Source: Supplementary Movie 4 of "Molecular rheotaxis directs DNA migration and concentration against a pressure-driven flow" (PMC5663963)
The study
The authors work with fluid-filled glass microcapillaries opening into a reservoir of dilute DNA, with no externally applied electric field. They test how pressure-driven flow and a difference in salt between the two solutions affect the DNA near the opening. There are no cells.

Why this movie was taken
It is one of a series at different flow rates (60, 120 and 240 psi in Movies 3-5); this is the 120 psi (2x) case. A capillary with a 10 µm lumen, 50 cm long, is filled with 100 mM Tris-HCl. Around it is 10 ng/µL HindIII-digested lambda DNA stained with PicoGreen, in low-salt buffer (1 mM HEPES-Tris per the methods). Pressure on the far end drives buffer out into the DNA. Brightness (greyscale, widefield epifluorescence, 10x air objective) reports stained DNA. Single panel; the view appears end-on, but this is not stated for this movie. The methods give one image per second, played at 10x speed; frames seem duplicated in this file. No clock or scale bar; time of pressure onset not marked.

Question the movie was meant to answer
At this flow rate, how is DNA fluorescence distributed around the capillary opening, and does it change over time?

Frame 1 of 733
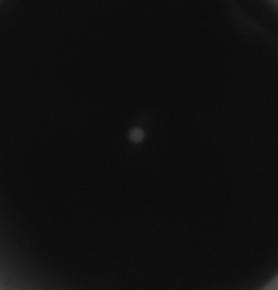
The system is a population of DNA molecules caught between a flow and a salt gradient. HindIII cuts lambda DNA into fragments of roughly 0.1 to 23 kb, all strongly negative and made visible by PicoGreen. They sit in low-salt buffer, while pressure is meant to push DNA-free 100 mM Tris-HCl out of the capillary, which should sweep them away. Salt also spreads outward, however, and chloride diffuses faster than the bulkier Tris cation. In other electrolytes with a faster anion, such as LiCl, the mismatch drives negatively charged particles toward higher salt with no applied voltage (PMC10416570); here it should make the salty side relatively positive and draw DNA inward, toward the opening. The experiment asks where DNA settles when this diffusiophoretic pull opposes outflow at 120 psi.

No trap is visible yet: the only bright feature is a small, round spot at what is probably the lumen mouth, with a weak, lopsided haze beside it. The broad dark area around it is probably the glass end face, and the brighter margins bulk DNA solution beyond its rim. The spot is not evidence of transport against the flow, because the authors' no-flow control shows a similar spot and haze that never grow into a cloud. It is probably DNA or stray light in the lumen. Pressure onset is unmarked, so outflow may not have begun.

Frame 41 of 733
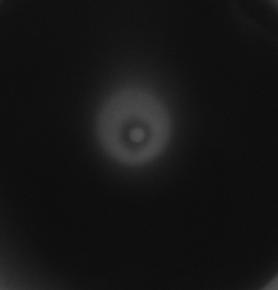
DNA is now building up in a ring around the mouth, probably where inward diffusiophoretic drift balances the outflow. The spot at the mouth stays alone and steady until about frame 25; then a faint halo appears, sharpens into a ring, and brightens at an accelerating and then nearly constant rate. That suggests pressure came on, or salt reached the reservoir, around then. In the authors' no-flow control no such cloud forms, so outflow is needed, probably because it keeps supplying salt. Close to the mouth the outflow is fastest and probably excludes DNA, leaving the dim gap. Farther out, the spreading flow slows and the salt gradient can draw DNA in. Widefield probably flattens a hollow, shell-like cloud into this ring.

DNA merely flushed from the lumen should spread outward and dilute, yet the ring brightens while its outer edge holds or, on its diffuse side, draws inward, so continuing supply from the reservoir fits better. Salt-dependent PicoGreen brightness could contribute. The lopsided shape probably reflects background flow or tilt.

The central spot was there before the ring and brightens less than the gap around it, as overlying light would produce, so it shows no DNA entering the lumen.

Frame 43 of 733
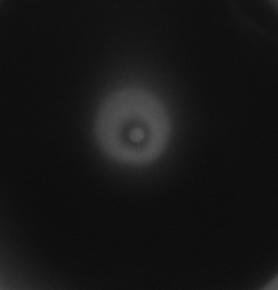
DNA is still being trapped in the ring, which brightens modestly over this short interval, perhaps only one or two new exposures, while its inner and outer edges stay put. That is what a stable capture zone should do: the balance between outflow and salt-driven drift sets where DNA stops, and the continuing supply from the reservoir sets how much collects.

If the central spot marks the 10 µm lumen, the ring reaches only about 25 µm from the mouth. Small ions diffuse that far in roughly a second, so the local salt gradient has probably already settled while much slower-diffusing DNA keeps arriving. Continued brightening at a fixed radius therefore favors accumulation over a salt effect on PicoGreen, without excluding it.

The dim gap persists and the central spot barely changes, so the added DNA is stopping outside the mouth, with no visible sign of entry into the lumen.

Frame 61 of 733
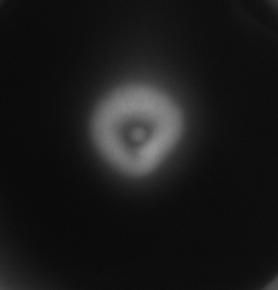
DNA is still accumulating outside the mouth, but the trap is no longer a stable round shell. The ring's fluorescence rises steadily to nearly twice its earlier level while its outer width grows by about a fifth. A fixed amount of flushed DNA would dim as it spread, so continuing supply from the reservoir still fits best, although my earlier argument from a fixed radius no longer holds.

The ring also develops a corner and a flattened, brighter side, whose positions change between exposures, while the dim gap becomes wedge-shaped. DNA fragments of many kilobases diffuse too slowly to rearrange over tens of micrometres in a few seconds, so flow or field-driven drift must be moving them. Possibly the concentrated DNA alters the local field and drives secondary flow; unsteady outflow or reservoir currents could do the same.

The central spot changes little and the ring now outshines it, so there is still no sign of DNA collecting in the lumen.

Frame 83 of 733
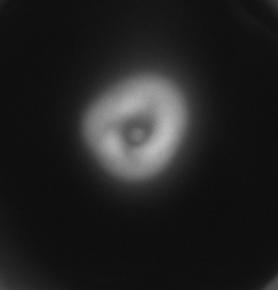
The DNA trap has broken its circular symmetry: the ring becomes a rounded triangle whose three corners travel clockwise around the mouth, by about 20 degrees between successive exposures, so that a new corner takes the place of the last about every 11 or 12 frames. Such steady order makes random flickering of the outflow less likely than I suggested, and the shifting corner seen earlier was probably the start of this pattern. Each step is small beside the 120 degrees between corners, so clockwise travel is the simplest reading, though sampling cannot exclude a faster pattern.

The dim gap reaches outward into the corners, while the brightest DNA lies along the flatter sides, nearer the mouth. Probably outflow escapes preferentially through the corners and DNA is drawn closer between them. A guess is that concentrated DNA, or salt-driven flow along the glass face, feeds back on the local flow. The DNA may itself orbit, or only the pattern may travel.

Capture continues meanwhile: the ring brightens by about a quarter and widens slightly, while the central spot gains no more than the gap around it.

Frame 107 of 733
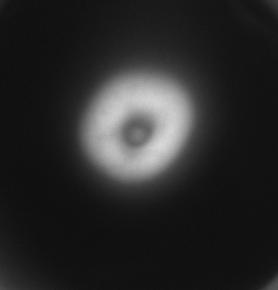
The trap keeps gathering DNA while its three-lobed distortion weakens but goes on turning. The ring brightens by roughly a fifth and widens slightly, so continued supply from the reservoir still fits best. The dim core stays about the same size, suggesting that outflow still sets the inner limit while added DNA thickens the cloud outside it.

The corners continue clockwise at nearly the same rate, about 20 degrees per exposure, so two more corners pass any one point in this interval. As they fade, a two-lobed stretch and a sideways lean of the core turn with them at the same rhythm, which is why the outline passes from a triangle through a rounded square to a tilted oval. One steady rhythm shared by several shapes points to a single sustained flow oscillation rather than separate accidents. The dim arms reaching into the corners shorten and largely fill, leaving DNA more evenly spread around the mouth. Probably the oscillation is changing mode, perhaps as accumulated DNA alters the local field or flow. A thicker cloud could also mask the arms in widefield projection.

The central spot barely changes, so there is still no visible sign of DNA entering the lumen.

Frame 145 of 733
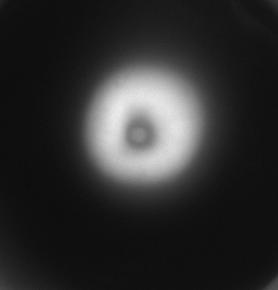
The trap is still filling, but more slowly: the ring brightens by only about a tenth and widens slightly, over a longer stretch than the previous fifth-sized gain. Probably losses are starting to catch up with capture, as a denser cloud leaks more DNA outward with the flow. Camera response or a limited supply of free PicoGreen could also flatten the rise.

The flow disturbance persists in a changed form. The weak three-cornered pattern keeps turning clockwise until about frame 119, then loses its order, and the outline alternates between tilted oval, nearly round and bluntly cornered shapes. The DNA-poor core still leans out and swings back about every ten frames, usually sweeping clockwise, so an oscillation close to the earlier rhythm survives while the regular three-cornered rotation does not.

A faint dim streak also opens from one corner of the core, shrinks to a speck and moves out to the ring's edge over roughly fifteen frames. It could be a thread of DNA-poor outflow or a small particle; either way it suggests that fluid moves outward through the ring there.

The gap and central spot both brighten slightly. Out-of-focus light from the thickening cloud is enough to explain that, so it is not evidence that DNA is entering the lumen.

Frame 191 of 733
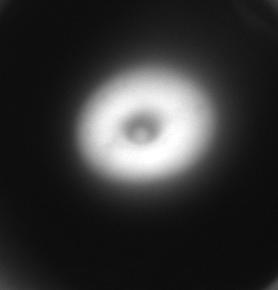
The trap keeps gathering DNA, and its flow disturbance is now a regular oscillation that stretches the cloud into an oval and swings the DNA-poor core around the mouth. About every 11 frames, roughly four times in this interval, the core leans to one side of the mouth, sweeps clockwise, recentres, and leans out again, while the oval's long axis turns clockwise with it. The rhythm is close to that of the earlier three-cornered rotation, so one- and two-lobed distortion have taken over from three as the same instability continues.

At full lean the fixed central spot sits at the edge of the dim core, and the brightest DNA lies just beyond that edge, along a flattened side. Probably the outflow is deflected away from this side, letting salt-driven drift bring DNA closer. A tilted cloud seen in projection could look similar in one view, but would not cycle. A period of several exposures is much longer than fluid takes to leave the mouth, so a slower process, perhaps DNA collecting and altering the local field or flow, probably sets the pace.

The ring brightens by roughly another tenth and its area grows slightly. Its brightest side now nears the display's white limit, so further accumulation may be underestimated. Brightening of the core and spot still fits overlying DNA, without showing entry into the lumen.

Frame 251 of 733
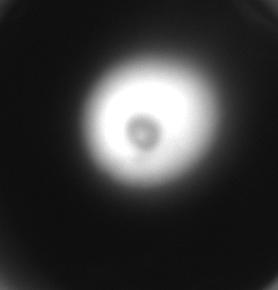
The trap keeps filling, but the DNA now collects unevenly: its two-lobed stretch fades and gives way to a one-sided cloud. The formerly bright flank dims and the opposite side becomes thick and intensely fluorescent, so DNA is redistributed as well as added.

The core still wobbles about every 11 frames, with falling amplitude, so single views catch its short extension in different directions and do not show a gradual march around the mouth. Averaged over this wobble, two slower changes remain. The core's lean drifts clockwise by about 45 degrees, while the weaker sector in the ring beyond it drifts counterclockwise by roughly 30 degrees, until both lie more nearly on the same side, away from the thick flank. Probably outflow now escapes mostly on that side and carries DNA off, while salt-driven drift packs it on the sheltered side. Reservoir cross-flow could also skew the cloud. As the thick side grows, the oscillation weakens, perhaps because a lopsided flow path is steadier than a symmetrical one.

The outer extent changes little. Much of the ring is now clipped at white, hiding further gain. The core brightens and the central spot loses contrast, as expected if DNA thickens above the mouth; entry into the lumen remains undemonstrated.

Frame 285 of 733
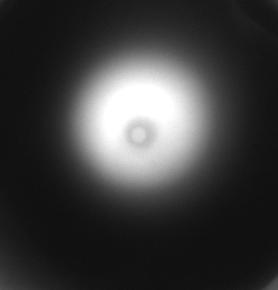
The DNA trap persists and stays lopsided, while its lean drifts slowly counterclockwise around the mouth by about 20 degrees, but the largest change here is probably a refocus rather than a change in the trap. In one short step midway through the interval, the cloud's outer edge softens, the clipped region shrinks, the core brightens and the central spot becomes a crisp disc. The spot then stays steady. Gradual DNA accumulation would not sharpen one structure while blurring another. A sudden drop in outflow could let DNA closer to the mouth, but would not explain the sharper disc, nor why the image near the distant rim of the glass changes in the same step.

If the focal plane moved to the glass face, much of the DNA sits at a different depth, probably out in front of the mouth, as a shell-like cloud would. The disc's fixed position fits the lumen opening. Its new brightness does not show DNA entry, and the brighter core is probably blurred light from the cloud.

Before and after the step, the core's weak extension keeps shifting direction, so the outflow probably remains unsteady. Brightness and width cannot be compared across the step to judge capture.

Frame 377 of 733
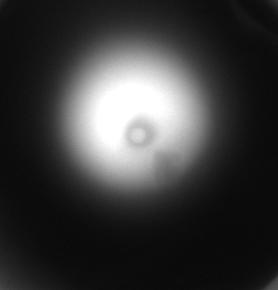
The trap keeps its one-sided shape, but the DNA-rich side swings slowly counterclockwise around the mouth, by about 35 degrees over the interval, and the cloud spreads outward modestly, mainly on that side. The mouth stays put, so this is not stage drift; probably a slow reservoir current or outflow-driven recirculation carries the DNA. With no further focus jump visible, the spread fits continued slow filling, although clipping at white hides the gain in the brightest part.

The new event comes late. From about frame 340 a distinct dim patch cuts into the cloud's edge on its weak side, then moves clockwise around the mouth by roughly 30 degrees, against the swing of the cloud. DNA-poor outflow could be breaking out through the thin side, like the brief streak seen earlier. However, the patch has surprisingly sharp, angular edges beside a blurred cloud, so a particle or aggregate that blocks light is at least as plausible. If so, its path would hint at sideways flow around the mouth, rather than DNA loss.

The core and central spot hardly change, apart from small shifts in the core's weak extension, so outflow probably still holds the inner limit. Nothing shows DNA entering the lumen.

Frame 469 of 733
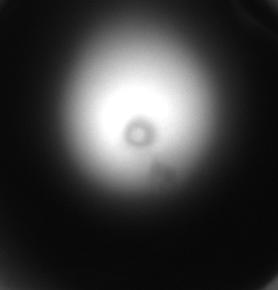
The trap now leaks or spreads DNA outward on its dense side: the cloud's diffuse margin extends away from the mouth there, mostly in the second half of the interval, and turns the outline egg-shaped. The opposite margin barely moves. The clipped bright zone does not grow with it and even shrinks slightly, so the extension looks more like DNA being carried outward than like denser packing near the mouth. Probably a slow reservoir current, or a recirculation driven by the outflow, pulls DNA off that side; continued capture may still replace it, but clipping hides the balance.

The DNA-poor core becomes rounder and more centred on the mouth, so the outflow jet probably leans less, though the cloud stays lopsided.

The dim patch stays in the same sector, its angular outline changing from view to view. The clockwise travel I described therefore did not continue. A light-blocking particle or aggregate, held near the face and wobbling in the flow, now seems likelier than an outflow channel. Entry into the lumen remains unshown.

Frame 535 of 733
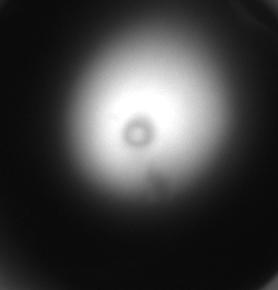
The trapped DNA cloud is swinging around the mouth rather than simply leaking further from one side. Its long axis tilts clockwise by nearly 30 degrees, mostly in the second half of the interval: one lateral margin pulls in slightly while the opposite margin advances more, and the densest DNA follows last. The mouth stays put, so this is not stage drift, and diffusion would spread the cloud evenly rather than turn it. DNA is probably being carried by a reservoir current or outflow-driven recirculation whose direction changes; the steady pull toward one side that I suggested earlier is therefore too simple.

The cloud widens slightly overall but the clipped zone shrinks a little, so redistribution is clearer than net capture. The DNA-poor core briefly bulges to one side, then becomes round again, keeping its size; outflow still probably sets the inner limit. The dim patch keeps changing outline and also creeps clockwise by about 10 to 15 degrees, in the same sense as the cloud, as a light-blocking particle or aggregate pushed by the same slow current might. Nothing shows DNA entering the lumen.

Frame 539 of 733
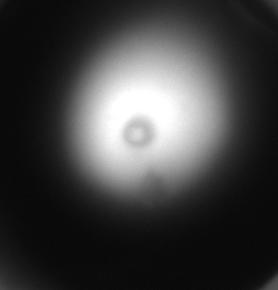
The trap holds its overall shape over these few exposures at most. The cloud's outline barely moves. Its apparent dimming and recovery is a one-exposure flicker: the cloud falls by 2 to 3 percent at every brightness level, inner and outer alike, and then returns, so lamp or exposure variation explains it and DNA need not have moved. What remains is a small change close to the mouth, where the densest zone ends very slightly shifted and the core's weak extension swings slightly, while the core keeps its size.

The inner trap could respond fastest because outflow is strongest there. For water-like buffer, these capillary dimensions and pressure give a mean lumen speed of roughly 5 mm/s, falling steeply as the flow spreads. The corresponding Reynolds number is only about 0.05, so the outflow should not lean or waver through inertia or turbulence. Salt-driven flow along the glass, feedback from concentrated DNA, or reservoir currents are likelier sources of unsteadiness, though none is demonstrated here.

The dim patch only changes shape within its sector.

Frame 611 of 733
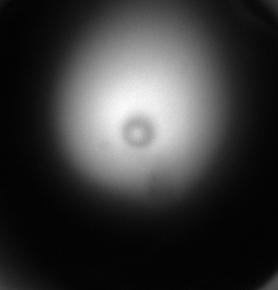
The trap now holds DNA less tightly: fluorescence beside the mouth falls by more than a tenth until its clipped zone disappears, while the cloud's diffuse margin reaches farther outward on the dense side. Because clipping hid the earlier peak, the true drop is larger than it looks. The mouth and core keep the same sharpness, so refocusing is unlikely. DNA is probably being carried outward faster than salt-driven drift packs it near the mouth, perhaps because salt building up in the reservoir weakens the gradient or nearby DNA is depleted. Photobleaching or weaker illumination fits less well, because bulk DNA beyond one part of the glass rim keeps its brightness and the cloud's margin moves outward. Whether total trapped DNA falls is unclear.

The cloud's axis also swings back counterclockwise by about 20 degrees, mostly in the second half, so the earlier clockwise turn was not sustained rotation.

The DNA-poor core keeps roughly its size and darkens slightly, as expected with less fluorescence overlying it. The dim patch creeps a little farther clockwise, extends toward the core for a time, then retreats; a passing particle or DNA-poor flow remains possible.

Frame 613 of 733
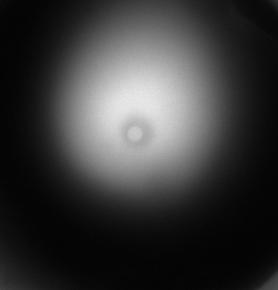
The DNA trap probably has not changed in this short step; a second refocus most likely explains the new view. From one exposure to the next, the small, soft central spot becomes a broader disc, while the surrounding core loses contrast, the cloud's inner part dims by about 5 percent, and light spreads into the dark surroundings, leaving the total nearly unchanged. Slow DNA molecules could not rearrange this much so quickly by diffusion. A sudden fall in outflow could bring DNA closer to the mouth, but would not enlarge and define the disc, nor change the image near the distant rim at the same moment.

The disc probably marks the lumen opening in the glass face, now in focus, with the DNA-poor core and most trapped DNA at another depth, probably out in the reservoir. The core now sits off-centre around the disc, as a tilted outflow or viewing angle could produce. The dim patch also fades, so the suspected particle may simply be out of focus.

The spot had been equally soft throughout the preceding dimming, so this sudden change does not explain that slower loss near the mouth. DNA entry remains unshown.

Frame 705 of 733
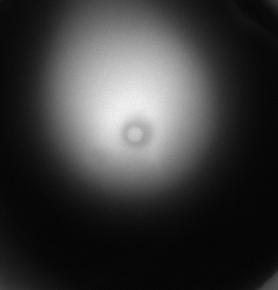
The trap still holds DNA beside the mouth, and the weakening I described before the refocus does not continue. The lumen disc stays equally crisp throughout, so brightness can be compared within this interval. Fluorescence on the dense side dips slightly, recovers to a little above its starting level about midway, falls back to the start, and rises again by the end, each swing only about 5 percent. Progressive photobleaching or steady exhaustion of nearby DNA would not produce such recoveries. Probably capture and outward loss are near balance, with redistribution making the local signal rise and fall; a net gain in total DNA is not shown.

The cloud also swings farther counterclockwise, by a little over 20 degrees and mostly early: one lateral margin retreats and loses fluorescence while the DNA-rich end leans the other way and stretches outward. The mouth does not move, so slow reservoir currents or outflow-driven recirculation probably carry the outer DNA. The DNA-poor core keeps its size and ends slightly better centred on the disc, so outflow probably still sets the inner limit. The disc does not brighten on its own, so DNA entry remains unshown.

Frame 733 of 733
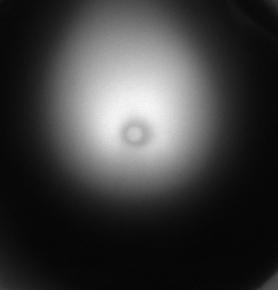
The trap is packing DNA more tightly and evenly around the mouth as the movie ends. Fluorescence rises beside the mouth, most clearly on its weaker lateral side, while the opposite outer margin pulls in, so the bright zone wraps farther around the core. The lumen disc stays sharp, making refocusing unlikely. Inward redistribution explains this at least as well as new capture, so a net gain in DNA is not established. Even so, the late brightening argues against bleaching or a collapsing salt gradient as the dominant process.

The cloud's leaning end also swings slightly back clockwise, so the previous counterclockwise turn was another reversible excursion, probably driven by slow reservoir currents.

The DNA-poor core keeps its size, and the disc does not brighten with its surroundings. Over the whole movie, then, DNA collects outside the mouth around a persistent exclusion zone, in a cloud that fills early and later keeps shifting shape, with no demonstrated entry into the lumen.

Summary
The system sets two transport processes against each other. Pressure drives DNA-free, salty Tris-HCl from the capillary, while the salt difference probably creates a diffusion potential that draws negatively charged DNA toward the mouth. Frame 1 shows only a small central spot, probably the lumen; the authors' no-flow control has a similar spot and forms no cloud. A halo appears near frame 27 and is a ring by 41. The ring nearly doubles in brightness by frame 61, so supply from the reservoir fits better than flushing of a fixed amount.

The trap then oscillates. A three-cornered pattern turns clockwise from about frame 57 to 119, one corner passing about every 11-12 frames. A two-lobed stretch and a lean of the DNA-poor core follow with a similar period, and the wobble fades as the cloud becomes one-sided by 251. Later the outer cloud extends and swings reversibly (251-733). Probable refocusing near frames 269 and 613 limits brightness comparisons. At frame 733 DNA remains concentrated outside a dim core, with no demonstrated entry into the lumen.

Only frame numbers are given because duplicated frames and unmarked pressure onset make real times uncertain.

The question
The movie answers the descriptive question clearly. DNA collects around the opening at 120 psi, leaving a dim annulus beside the mouth (frames 41-83), and this distribution changes. It fills quickly, becomes thick and lopsided (251-285), extends outward (377-469), swings around the mouth, and persists in an elongated cloud at the end (733). It is not a fixed, symmetrical ring, but the radius of its exclusion zone stays nearly constant, about one lumen diameter.

Companion movies show that flow matters. At 60 psi the cloud covers the mouth with almost no gap; at 240 psi the gap is about twice as wide as here. That fits a balance in which outflow, falling as distance squared, meets a more gently falling inward drift.

The movie answers only partly how much DNA is trapped and why. White clipping, refocusing and projection prevent a reliable total. Without a matched-salt control in the movies compared, salt-driven trapping remains an inference.

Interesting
1. The trap oscillates with a nearly constant rhythm of about 11 frames while its shape passes from three lobes to two to one (frames 57-251). At so low a Reynolds number this is unlikely to be inertial. DNA-rich zones may feed back on local flow or electric field. The rhythm is measured, but its cause is a guess. Faster imaging with neutral tracer beads, at several DNA concentrations, would separate moving fluid from moving DNA and test whether the rhythm depends on DNA.

2. The outer cloud swings while the mouth stays still (251-733), and the exclusion zone keeps its size. The trap may have a flow-controlled inside and an outer part carried by slow reservoir currents. I am moderately confident of the distinction, less of its cause. Enclosing the reservoir and tracking beads at several depths would test it.

3. The cloud becomes broad and graded rather than one sharp shell (285-733). Different HindIII fragments may settle at different distances, but blur and accumulation could produce the same gradient. Confidence is low, since PicoGreen does not distinguish fragment lengths. Single-length DNA run separately, or two lengths with different covalent labels, imaged confocally, would test for sorting.

